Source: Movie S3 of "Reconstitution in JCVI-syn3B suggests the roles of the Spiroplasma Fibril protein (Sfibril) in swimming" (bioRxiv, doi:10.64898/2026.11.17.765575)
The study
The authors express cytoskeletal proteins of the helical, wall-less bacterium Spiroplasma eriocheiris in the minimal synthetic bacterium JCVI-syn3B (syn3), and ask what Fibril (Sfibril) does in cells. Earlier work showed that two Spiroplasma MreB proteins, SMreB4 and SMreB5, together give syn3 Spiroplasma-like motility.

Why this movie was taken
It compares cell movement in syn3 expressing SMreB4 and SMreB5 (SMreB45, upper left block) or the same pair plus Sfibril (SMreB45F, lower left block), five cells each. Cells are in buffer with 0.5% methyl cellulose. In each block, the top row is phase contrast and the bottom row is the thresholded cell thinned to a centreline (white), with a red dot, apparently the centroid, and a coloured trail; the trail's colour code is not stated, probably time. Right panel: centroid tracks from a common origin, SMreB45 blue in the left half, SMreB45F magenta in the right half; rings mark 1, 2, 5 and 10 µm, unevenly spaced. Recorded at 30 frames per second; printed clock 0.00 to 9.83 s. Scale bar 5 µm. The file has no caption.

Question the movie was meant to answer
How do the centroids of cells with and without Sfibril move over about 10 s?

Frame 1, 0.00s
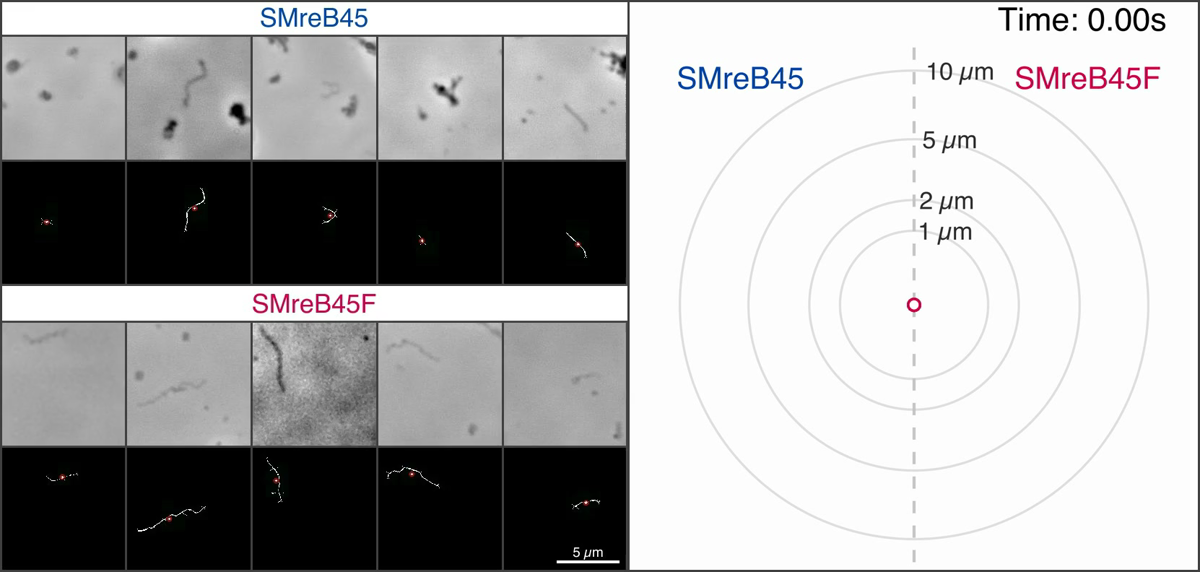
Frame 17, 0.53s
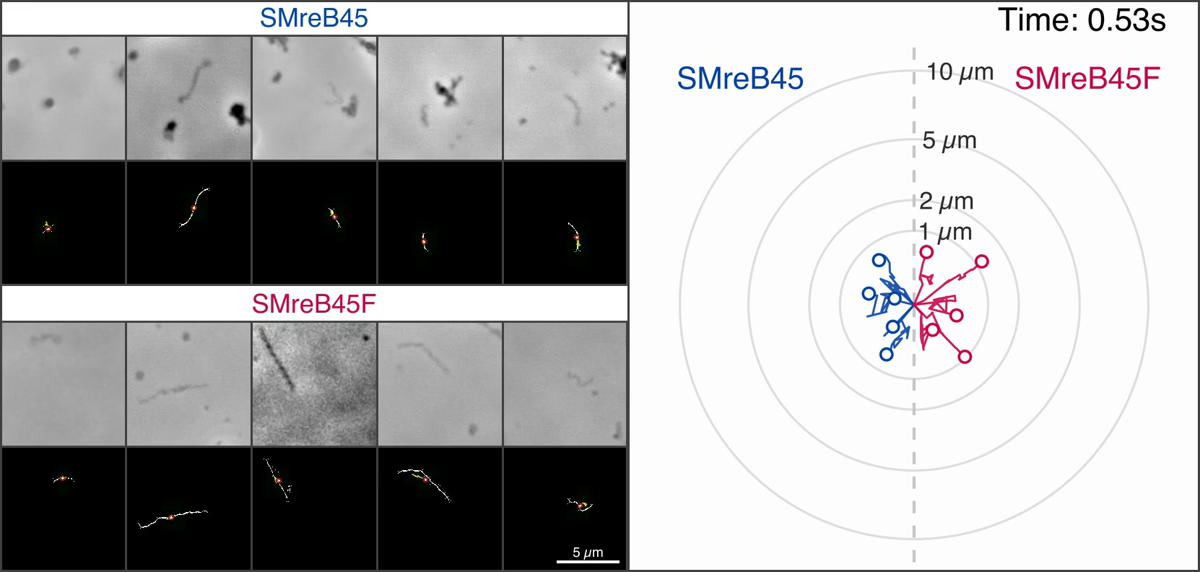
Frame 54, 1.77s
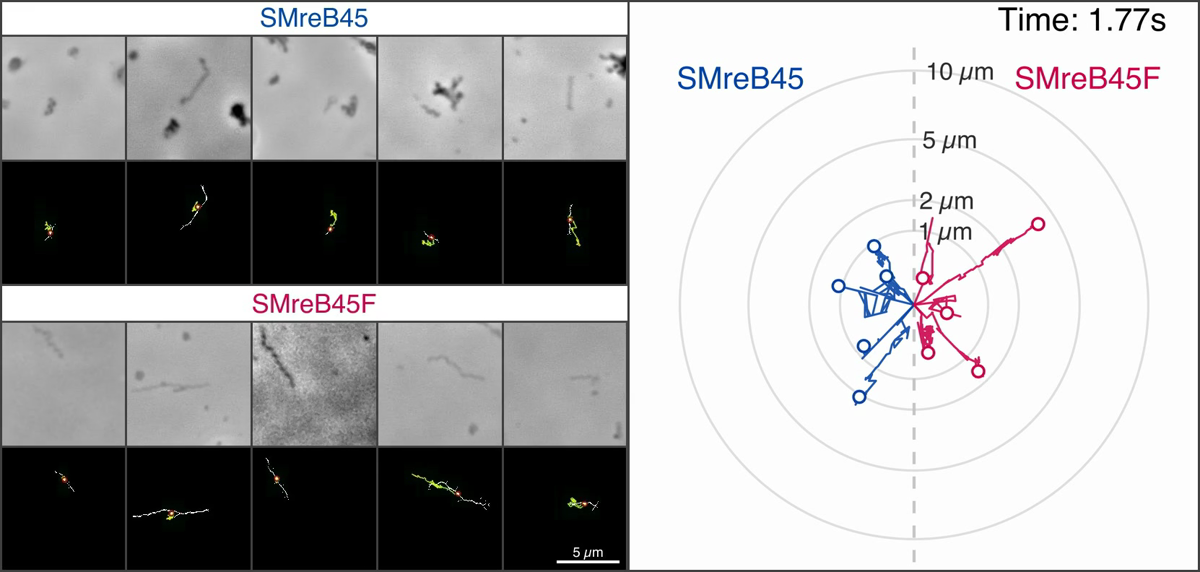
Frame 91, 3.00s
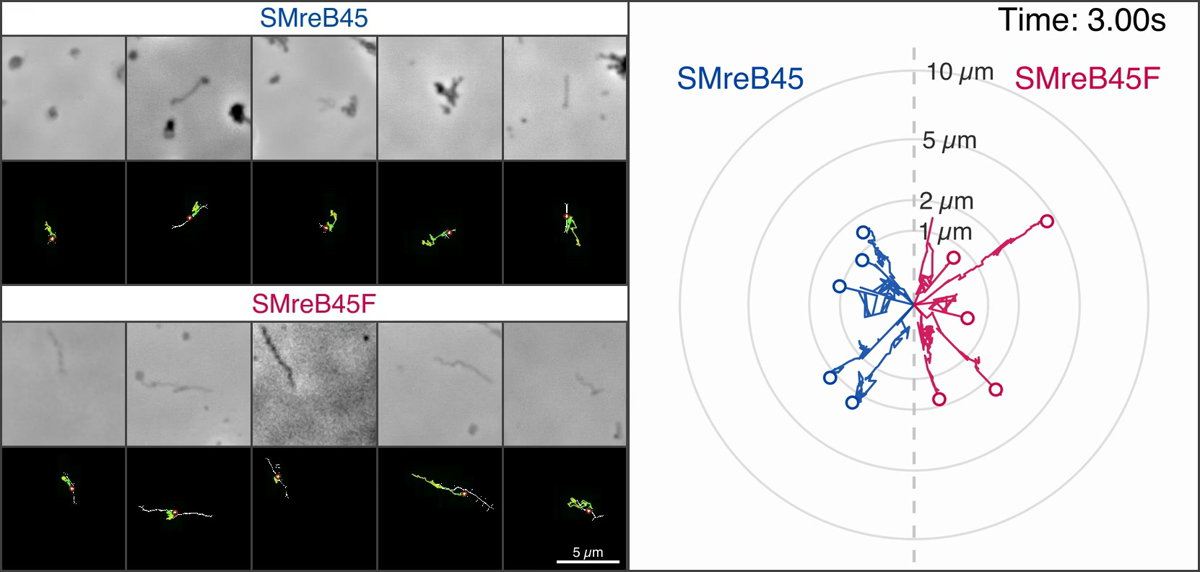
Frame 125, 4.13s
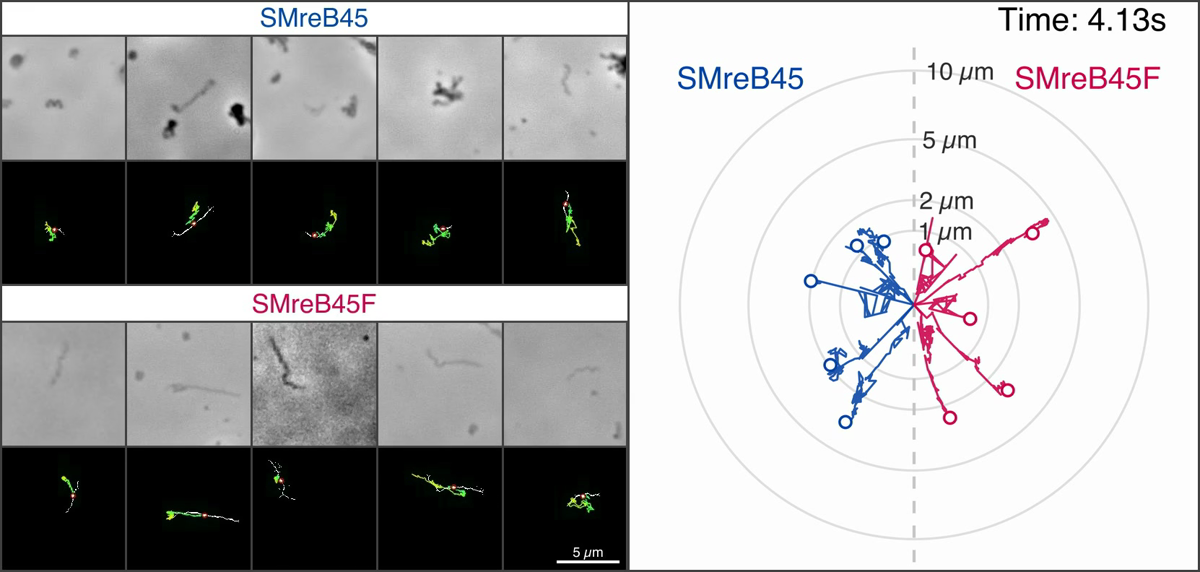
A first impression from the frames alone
An MreB-only cell cycles between dot and zigzag nearly four times a second without swimming. Seen: the cell swings between a roughly 1.1 µm dot and a 1.7 µm zigzag of two or three bends throughout the recording, yet ends only about 1.6 µm from its start. My notes found no comparable rhythm in the other cells tested. Established: motion that retraces the same shapes gives little net thrust at low Reynolds number. Inference: SMreB4 and SMreB5 may form an oscillator that compacts and extends a short helix all at once, without a wave travelling along it. In that case rhythmic force is present but directional phasing is missing. Steady end-on tumbling or rotation of a rigid helix is the main alternative.

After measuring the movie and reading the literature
Short MreB cell flips rhythmically in place
One very short minimal-bacterium cell carrying two Spiroplasma actins alternates between a dot and an M-shaped outline about 3.8 times a second while hardly travelling, and its outline usually reappears upside down, so it turns or rolls each cycle rather than simply shrinking and stretching back along the same path.

The test that should separate tilting from compaction did not decide. It works on simulated cells, favouring the right model in 90% or more of frames, but ties on the real one. Handedness, depth and energy dependence could not be measured, and no other movie allows a repeat. Everything below concerns one cell of ten.

The pulsing itself is real. In raw phase contrast the compact SMreB45 cell runs between about 1.0 and 1.65 µm in apparent length, with a peak at 3.75-3.85 Hz holding about 60% of the length variance, 17.7-fold above background where 6.6 is the 99.9% limit. Dot, M and W are plain by eye. Two neighbours in the panel do not pulse in length. The rhythm drifts and lapses twice. Net displacement is 1.66 µm. None of the other nine cells shows the rhythm, but that survey used skeletons and was weak.

The proposed retraced, reciprocal compaction is not supported. The M reappears upside down in 16 of 27 successive extended phases (p=0.005), and this holds over 12 threshold settings. A looser permutation test over all phases was not significant (p=0.15). Simulated retraced compaction inverts in 0 of 38 passes. So does a simulated tumble without roll. Adding half a turn of roll per cycle gives 38 of 38 for either model. Roll or turning in most cycles is therefore needed, whether the helix tilts or shortens. Images across a dot match no better than random extended ones.

I favour active three-dimensional reorientation with roll, probably of a body that also bends, at about 0.5. For it: the dot is darker while integrated density barely changes, and Brownian turning is too small and unrhythmic. Against it: the fits tie, fitted tilt reaches only about 60°, rotation direction does not persist, and the 39° axis jumps exceed the 16° of my simulated tumbles, so they are not evidence for tilting in particular. Compaction with roll, and folding at a kink, remain open. That helicity shifts drive the motion is inference.

The paper does not report this rhythm in the text and figures I saw (Figs 1, 4, 5, 6); its MSD steps are longer than the cycle. It does report continual handedness shifts, short kink travel and strong bending in this strain. The nearest earlier paper found active cells that do not swim, and rotation with reversals at around 12 per second. What is left as new is the slow cycle with outline inversion in one short free cell. Fast three-dimensional imaging of many short cells would decide.

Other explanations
Whole-cell compaction with half a turn of roll per cycle (about 0.2): fits tie with tilt; simulated version inverts the arch 38 of 38. Not excluded.
Folding or bending at a mid-cell kink (about 0.2): some compact frames are triangular, SMreB45 cells bend strongly (Fig 5D), and the tie in the model test suggests a non-rigid body. Not modelled.
Retraced compaction as first proposed (about 0.05): 0 of 38 inversions expected, 16 of 27 seen; images across a dot match no better than random extended ones (0.854 v 0.828, p=0.28; 0.956 within an episode).
Steady rigid end-over-end tumble without roll (<0.05): 0 of 38 inversions expected.
Brownian tumbling (<0.03), focus change or segmentation flicker (<0.02): a check.
A glass tether is not excluded; the centroid has no 3.75 Hz peak.

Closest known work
Nearest: PMC9710875 (passages read): 48% of syn3B cells with the Spiroplasma gene set actively move but only 13% are helical swimmers; free parts of bound cells rotate with reversals; helix rotation 11.6 ± 4.8 per s; the SMreB4+5 pair suffices. Same: active rotation, often without swimming. Left as new: the roughly 3.8 Hz dot/M cycle with arch inversion in one short free cell.
PMC13310574 (passages read): classes some MreB pairs as 'undulate in place', SMreB4+5 as swimming.
PMC9663586 (passages read): Mycoplasma with Spiroplasma MreB kinks without efficient swimming; suggests kink frequency or polarity falls short.
PMC13310577 (passages read): live MreB5 imaging; no matching rhythm in passages read.
PMC6244147 (passages read): Spiroplasma motility in methyl cellulose; 0.5% of one grade 2.9 mPa s.
PMC8432965 (search abstract only): kinks rotate the body.

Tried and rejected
Mirror test of outlines: M too symmetric, inconclusive. Rigid v three compaction image models: tie on the real cell although the test works on simulations. Axis jump as proof of tilting: withdrawn, simulated tumbles give only 16° v 39° seen. Half-frequency test: arch components broad, 1.4-2.3 Hz. Permutation test of arch direction over all phases: p=0.15. 'Always the same M face': arch strengths resemble random roll (my comparison), so not claimed. Yet a simulated roll of 1.7 half-turns gave 11 of 38 inversions, so the roll is near, not exactly, half a turn. Skeleton-row survey: weak positive control. Left-edge cell intensity: no 3.75 Hz peak.

